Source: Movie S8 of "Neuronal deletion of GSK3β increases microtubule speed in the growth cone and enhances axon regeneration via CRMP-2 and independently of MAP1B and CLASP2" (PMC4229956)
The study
The authors use cultured dorsal root ganglion (DRG) sensory neurons and rodent spinal cord injury to ask how GSK3β and the proteins it phosphorylates affect microtubules in the growth cone and axon growth.

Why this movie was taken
CRMP-2 is a tubulin-binding protein that GSK3β phosphorylates at threonine 514. It is one of several GSK3β substrates tested. Naïve (not previously injured) adult rat DRG neurons express EB3-GFP (green), which accumulates at the tips of growing microtubules, so these appear as small moving spots called comets. Four panels, left to right: control (EB3-GFP alone), or EB3-GFP plus wild-type CRMP2, T514A-CRMP2 (cannot be phosphorylated at this site) or T514D-CRMP2 (mimics phosphorylation). Each panel shows the end part of one neuron process, including its growth cone. Live spinning disk confocal imaging, one frame every 2 s, 200 s in total, played 30x faster. Scale bar 5 µm.

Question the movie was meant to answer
Does CRMP-2, or its phosphorylation state at this site, affect how microtubules grow in the growth cone?

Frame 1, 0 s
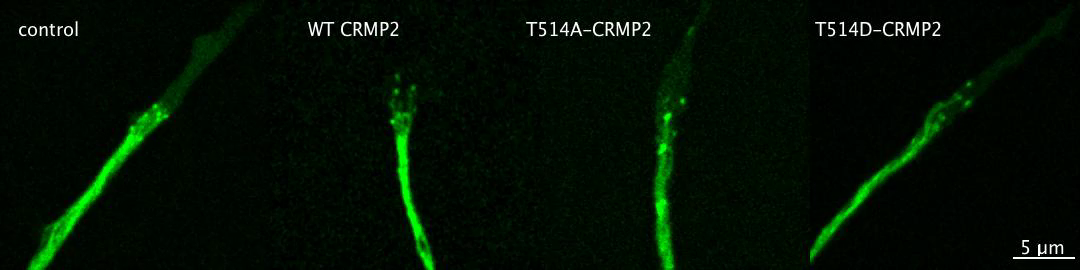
Each sensory axon ends in a growth cone, where microtubules from the packed shaft fan out and probe the actin-rich periphery. Tubulin adds at their plus ends, and EB3-GFP binds the newly added, GTP-like lattice there and leaves as it matures, so a comet marks a microtubule that is growing; one that pauses or shrinks loses it. CRMP-2 promotes microtubule assembly in vitro (PMC5587665), and phosphorylation by GSK3β at sites including T514 weakens its tubulin binding (PMC7325199). If this site governs growth cone microtubules, T514A should raise comet speed, lifetime or reach. T514D need not lower them: if GSK3β already keeps most CRMP-2 phosphorylated in these naïve neurons, T514D and WT could look like the control.

All four neurons already have growing plus ends at the axon's end: discrete EB3 spots lie where the dense shaft signal gives way to the growth cone. The shaft is bright probably because many comets overlap in a tight bundle, with some EB3 along the lattice. Beyond the spots, the control, T514A and T514D processes continue as faint extensions, probably soluble EB3-GFP in cytoplasm that few growing microtubules have entered; in T514A this is a growth cone about 2.5 µm wide that tapers to a strand, with one spot at its neck. The WT neuron has a small splayed cluster of spots. With one cell per condition and no motion yet, these differences could simply be growth cone shape.

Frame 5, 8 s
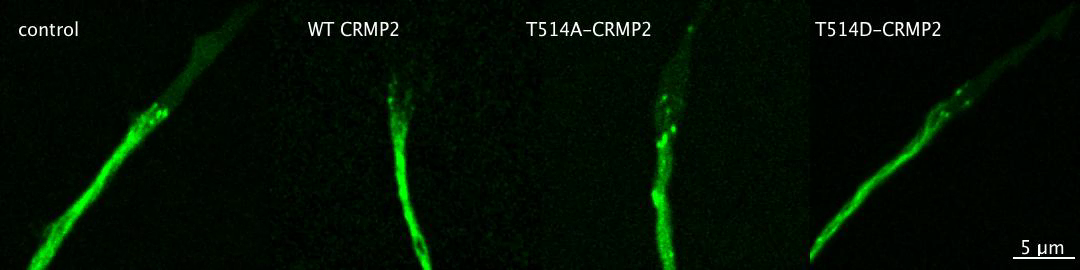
Plus ends gain and lose EB3 within seconds in all four neurons, but only in T514A do they clearly travel. Its bright comet just ahead of the shaft moves about 0.5 µm toward the tip by 8 s, near 4 µm/min, as expected for a microtubule adding tubulin. Its front does not advance, because leading spots fade meanwhile; the far spot at the neck fades and returns in place, so it is probably not a steadily advancing comet. In the control, comets change at the mouth of the shaft without entering the extension beyond. In T514D, the leading spot holds position, then nearly disappears, consistent with a pause or shrinkage, though it may have left focus; a second comet lights about 1 µm behind it.

Growth cone actin flows rearward, so a microtubule can add tubulin and still make little net progress, which may explain the near-stationary spots in the other neurons. The WT fan reshuffles and loses its farthest spots, and EB3 signal thins in the last stretch of shaft, perhaps as the bundle loosens or the process tilts. Eight seconds is too short to compare the T514 mutants.

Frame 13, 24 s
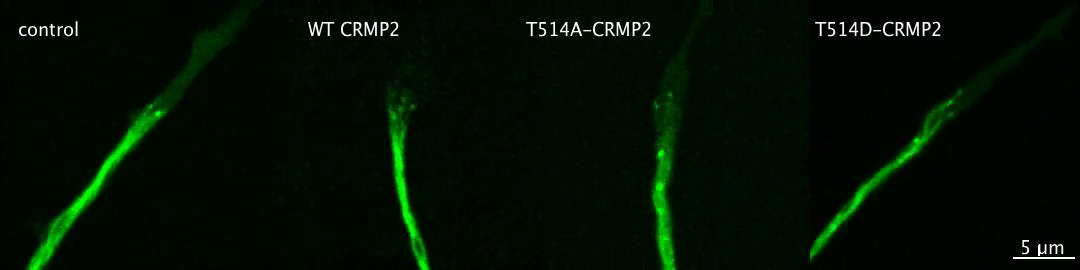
Plus ends keep turning over, and three of the four neurons lose reach while T514A holds its own. In T514A the far spot is gone by about 14 to 16 s, and the chain of comets where the shaft opens fades by 18 s, so those microtubules have probably paused or begun to shrink. Yet new spots light at the front of the growth cone from 18 s, so its front stands about where it did at 8 s. By 22 s a bright spot appears farther back in the shaft, so growth there continues.

In T514D, the second comet creeps forward about 0.4 µm and stops by 12 to 14 s, some 0.7 µm short of where the first one ended. It then dims to a thin strand, and the next bright spots, from 18 s, lie farther back still. Each growth episode ends short of the last, as if the territory open to microtubules were shrinking or the lattice were being carried rearward. The control drops from several comets to one or two at the mouth, and its extension stays unentered. The WT fan becomes more compact, having lost about 1.5 µm of reach since the start.

T514A keeps its reach while T514D loses ground, but one cell over 16 s cannot settle it.

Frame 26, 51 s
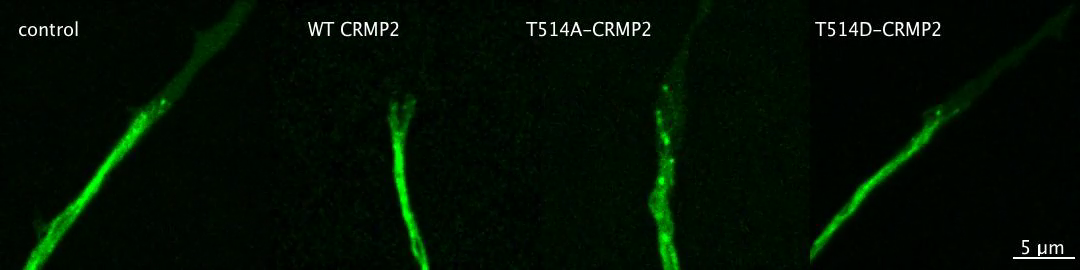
Microtubules in the T514A neuron grow far into its growth cone. A central comet advances about 1.5 µm between 22 and 38 s, near 5 µm/min, giving the farthest reach of the main group so far. The shaft keeps producing bright EB3 spots, one travelling toward the mouth from 34 s at about 3.5 µm/min. By 42 s several plus ends cluster where the shaft opens, and by 46 to 51 s a staggered row of spots lies beyond it, along one side of the growth cone. The row probably reflects microtubules following a shared track, with some growth restarting locally, since not every spot can be traced back to the shaft. The earlier loss at the mouth was therefore brief.

The WT fan resolves into a two-pronged fork, as if its microtubules had sorted into two bundles, without gaining ground. In T514D the curved, splayed strands fade or merge into the shaft by about 42 s, and its foremost plus ends now lie about 2 µm behind their starting limit. A control comet edges about 0.4 µm past the mouth from 44 s, then slows.

T514A's moving comets fit favoured assembly by unphosphorylated CRMP-2, though one cell cannot show that CRMP-2 is the cause.

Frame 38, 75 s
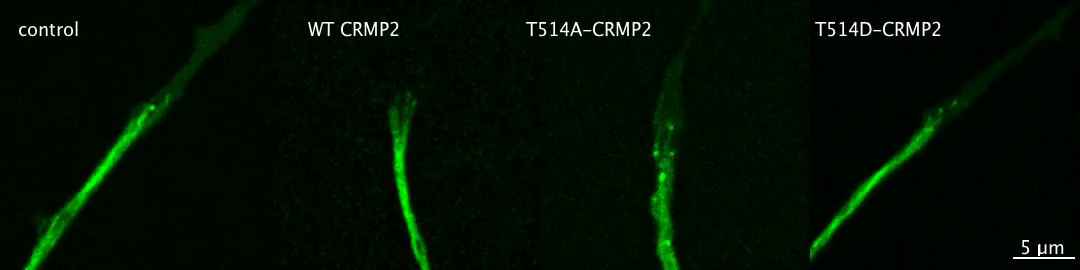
The T514A burst moves forward and then collapses. Plus ends in the row beyond the shaft keep growing, one advancing about 1.6 µm from 50 to 73 s at roughly 5 µm/min, while the front stays near its farthest reach. The row thins from 63 s, one or two forward spots remain to 73 s, and by 75 s that territory holds only diffuse EB3, with the front 2 to 3 µm farther back. Those microtubules have probably paused or shrunk. A new bright comet leaves the shaft at about 67 s, and by 75 s several spots lie at the mouth, so new growth starts behind the old. The faint growth cone ahead is also narrowing, so the space open to microtubules may be shrinking.

Control comets brighten most near 65 to 67 s. The bright one creeps forward at about 2 µm/min, and a weaker one edges just past the mouth; part of this is the whole process sliding slowly toward its tip. The WT fork keeps its reach while spots light and fade at both prong tips, so each prong still contains growing ends. T514D, sparse around 55 to 67 s, regains a short line of spots by 73 to 75 s, well short of its starting reach. Plus ends here advance less than in T514A.

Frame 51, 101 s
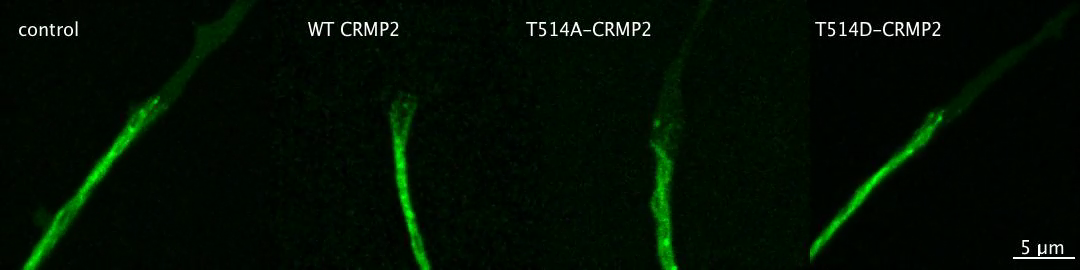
Each axon keeps renewing its plus ends, but none converts that growth into lasting advance. In T514A one spot lies ahead of the cluster at the shaft mouth by 79 s and dims at 83 s, then the cluster shrinks to a few weak spots by 97 to 101 s. Growth continues behind it: the comet that set out in the shaft near 67 s keeps moving toward the mouth at about 4.5 µm/min, and another spot grows ahead of the shaft from 92 s. No row like the 46 to 51 s one forms, so supply from the shaft alone does not ensure wide entry into the growth cone, which is narrower than before.

T514D lights a forward spot at 79 s, loses it by 83 s and regains it weakly near 89 s. By 97 s its brightest plus ends cluster at the shaft mouth, roughly 2 µm back, probably through pausing or shrinkage of the leading ones. Control microtubules splay slightly at the mouth into a staggered chain whose leading spot gains only about half a micrometre from 89 to 97 s, then slips back slightly as it dims. The WT prongs round together near 89 s and reopen without gaining reach.

Both mutants lose reach, but T514A comets still travel faster while they last, so reach and growth speed need separate reading.

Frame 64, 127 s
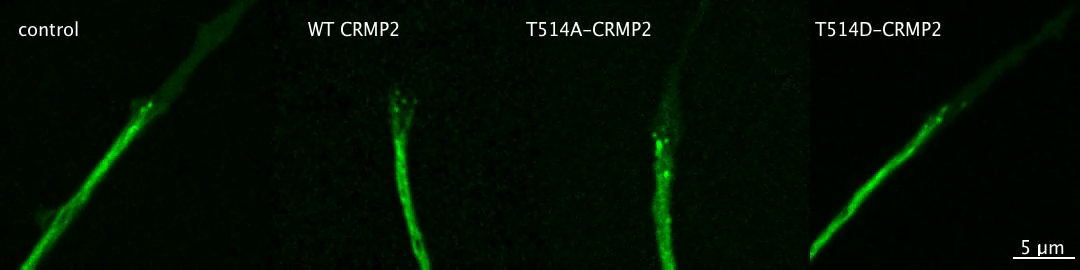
Plus ends again enter the T514A growth cone, but they do not hold it. Three EB3 spots light ahead of the shaft by 105 s, and by 113 s a loose chain links the shaft to the growth cone, so growth continues all along the route. The forward spots then thin out, and by 123 to 127 s the brightest plus ends crowd at the shaft mouth, 1 to 1.5 µm behind the 105 s front. The leading microtubules probably paused or shrank while new ones arrived; rearward actin flow may also have carried some back.

In T514D, the plus ends at the mouth creep forward at only about 1.5 µm/min, and a weak spot 1 to 1.5 µm ahead of them shows from about 115 s and is clearer from 123 s. WT prongs dim near 113 s, then regain several tip comets at almost the same reach; one seems to advance about 1 µm from 119 s, so WT microtubules can also grow fast in short bursts. The control keeps one bright spot at the mouth for about 20 s that barely advances, so that plus end is probably adding tubulin while being pushed back, unless several microtubules take turns there.

The T514D neuron regains some reach as T514A loses it, probably unsynchronised fluctuation.

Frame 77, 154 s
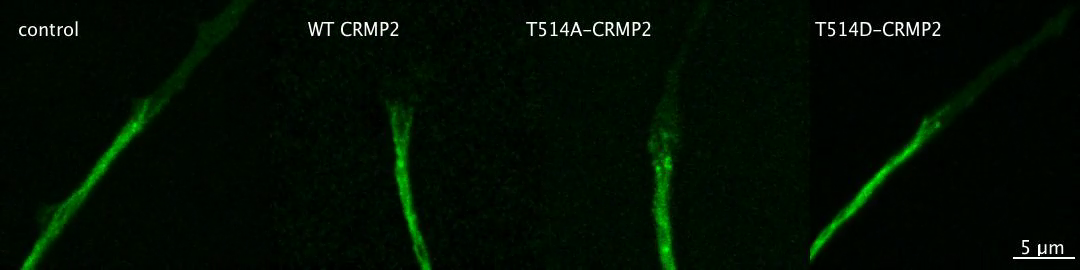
Plus ends change places between the two mutants again. In T514D, the forward spot lasts only to about 133 s; two brighter plus ends just behind it peak from 129 to 135 s, gaining about 0.4 µm, and fade by 141 s, leaving a few weak spots on splayed strands near the mouth. T514A dims around 135 s, regains forward spots by 141 to 145 s, and by 149 s has a scattered group spread across the growth cone base, already weaker at 154 s. This reverses the previous interval, so the alternation in reach looks like independent fluctuation rather than a T514 effect.

Control and WT lose tip comets while their microtubules apparently stay in place. The control's leading spot stays lit from 127 s to about 150 s without net advance, then fades, though a thin strand still reaches the mouth; a bright spot nearly 2 µm back at 147 to 152 s suggests growth starting or passing there. WT prongs still carry tip spots to about 143 s, then become smooth strands with slightly less reach. These ends have probably paused, with weak EB3 along the lattice. Steady bleaching, strongest in the control, adds to the dimming.

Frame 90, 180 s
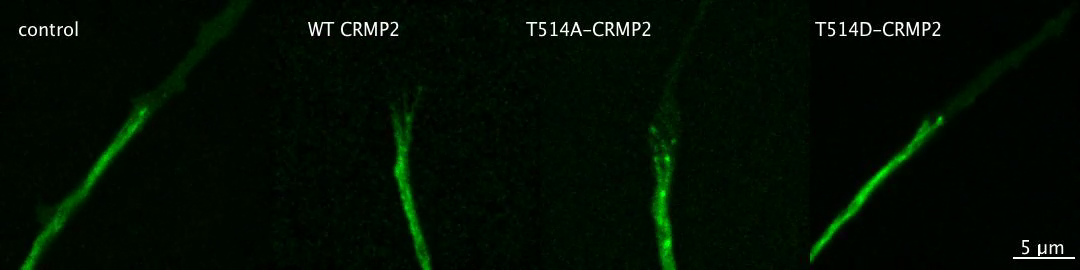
Comets reappear at the tips of all four axons, so the fading at 154 s was partly pausing; the continuing overall loss of signal in control and WT shows that bleaching contributed. In the control, a bright EB3 spot lies just behind the shaft mouth at 162 s and a separate one sits at the mouth by 166 s. Both are visible together to about 170 s, so at least two microtubules grow there. The leading one persists to about 178 s and dims by 180 s without entering the extension.

WT microtubules gain the most ground: weak spots appear ahead of the prongs from about 162 s, a tip comet brightens at 176 s, and by 180 s the fork has thin strands, one reaching roughly 1 to 1.5 µm farther. Individual microtubules have probably grown out of the prong bundles.

T514A gives the clearest growing microtubule: one bright comet runs along its shaft from about 155 s, covering about 1.5 µm by 177 s at 4 µm/min. At its tip, forward spots light at 162 s, dim at 166 s, then a staggered group rebuilds by 176 to 180 s. T514D regains bright spots at its mouth from 168 s, but the leading one advances at only about 2 µm/min. Both mutants recover together in reach, yet their comets differ in speed.

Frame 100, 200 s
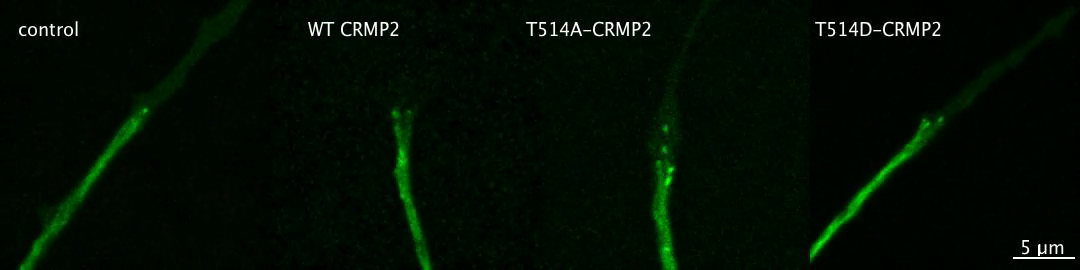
Microtubules in the T514A growth cone grow forward visibly while older leading ends stop. The left-hand leading comet gains about 0.3 µm by 184 s, then loses its EB3 by 190 s, so that microtubule has probably paused or begun to shrink. From about 190 s a central spot advances roughly 0.7 µm, a second follows behind it, and two bright comets at the shaft mouth gain about 0.5 µm between 194 and 200 s. The shaft comet that started near 155 s is still travelling. Several microtubules are thus adding tubulin at about 3 to 5 µm/min, so the lack of lasting advance comes from short growth episodes rather than absent growth.

WT loses its thin forward strand and ends with comets at both prong tips. T514D tips light and fade about 3.5 µm behind their starting reach, and control comets still stop at the mouth.

Over 200 s, all four neurons keep growing plus ends, but they differ in motion. T514A comets net about 2 to 3 µm/min, against about 1 µm/min in control and T514D and no more in WT, where comets are hard to resolve. That is the direction expected if unphosphorylated CRMP-2 speeds growth, with T514D resembling control. One cell per condition, and denser bundles in the other three, keep this a suggestion.

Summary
Each sensory axon carries a packed microtubule bundle that opens into the growth cone. EB3-GFP marks plus ends while they add tubulin, so a comet that disappears suggests pausing, shrinkage or loss of focus. All four neurons grew microtubules throughout, in short episodes, but the comets behaved differently. In T514A they travelled clearly, in the shaft and the growth cone, at about 3 to 5 µm/min: they reached farthest at 38 to 57 s, withdrew by 75 s and kept re-entering the growth cone base. In the control and T514D many bright spots stayed lit for 10 to 25 s while creeping forward at 1 to 2 µm/min or not at all. The WT fan gathered into a two-pronged fork whose tips lit and faded, with a few fast bursts. Comparing 0 with 200 s, the main plus-end front ends roughly 1 to 3.5 µm farther back in every neuron. Growth therefore continued without net advance, probably countered by shrinkage or rearward actin flow.

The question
The movie answers this partly. Its one T514A neuron has the fastest plus ends: comets net about 2 to 3 µm/min, against about 1 µm/min in control and T514D and no more in WT. A naïve neuron in a companion movie of this study also nets about 1 µm/min, and a conditioned one about 3. This fits unphosphorylated CRMP-2 speeding microtubule growth while T514D changes little, as expected if GSK3β already keeps CRMP-2 phosphorylated in naïve neurons. Reach shows no such difference: all fronts end farther back, and the two mutants alternate. The evidence is weak, with one cell per condition, unknown expression levels and endogenous CRMP-2. Dense bundles hide comets in the other three cells, and the gap narrows when near-stationary signal is removed. A conditioned T514D neuron in the companion movie also nets about 3 µm/min. Comet speed, lifetime and number need measuring across many cells.

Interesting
1. The plus-end front withdraws in all four neurons, control included. The distal T514D process stays still and the control process slides about 1 µm toward its tip, so process retraction is not the cause there. In T514A the growth cone just ahead of the plus ends narrows from about 2.7 to under 1 µm, so withdrawal and tapering go together. I am fairly sure of this, but not of the cause; light stress or actomyosin pull are possible. Lower light doses, blebbistatin and labelled tubulin would separate these.

2. Control and T514D spots keep EB3 while barely advancing. In other DRG growth cones comets average about 6 to 7 µm/min and slow near the front (PMC6056669). Either rearward flow cancels their growth, or several microtubules take turns at one place. The slow motion is clear, the mechanism a guess. Speckled tubulin and labelled actin alongside EB3, then slowing the flow, would tell these apart; the same test would show whether T514A speeds polymerisation or loosens coupling to actin.

3. Splayed microtubules gather into tighter bundles: the WT fan becomes a fork, and the curved strands at the T514D mouth fade or merge into the shaft by about 42 s. This could be bundling by microtubule-associated proteins, narrowing of the process, or loss of strands. I am moderately sure of the compaction, although bleaching may exaggerate it. Labelled tubulin with a membrane marker, with and without MAP1B, would test it.

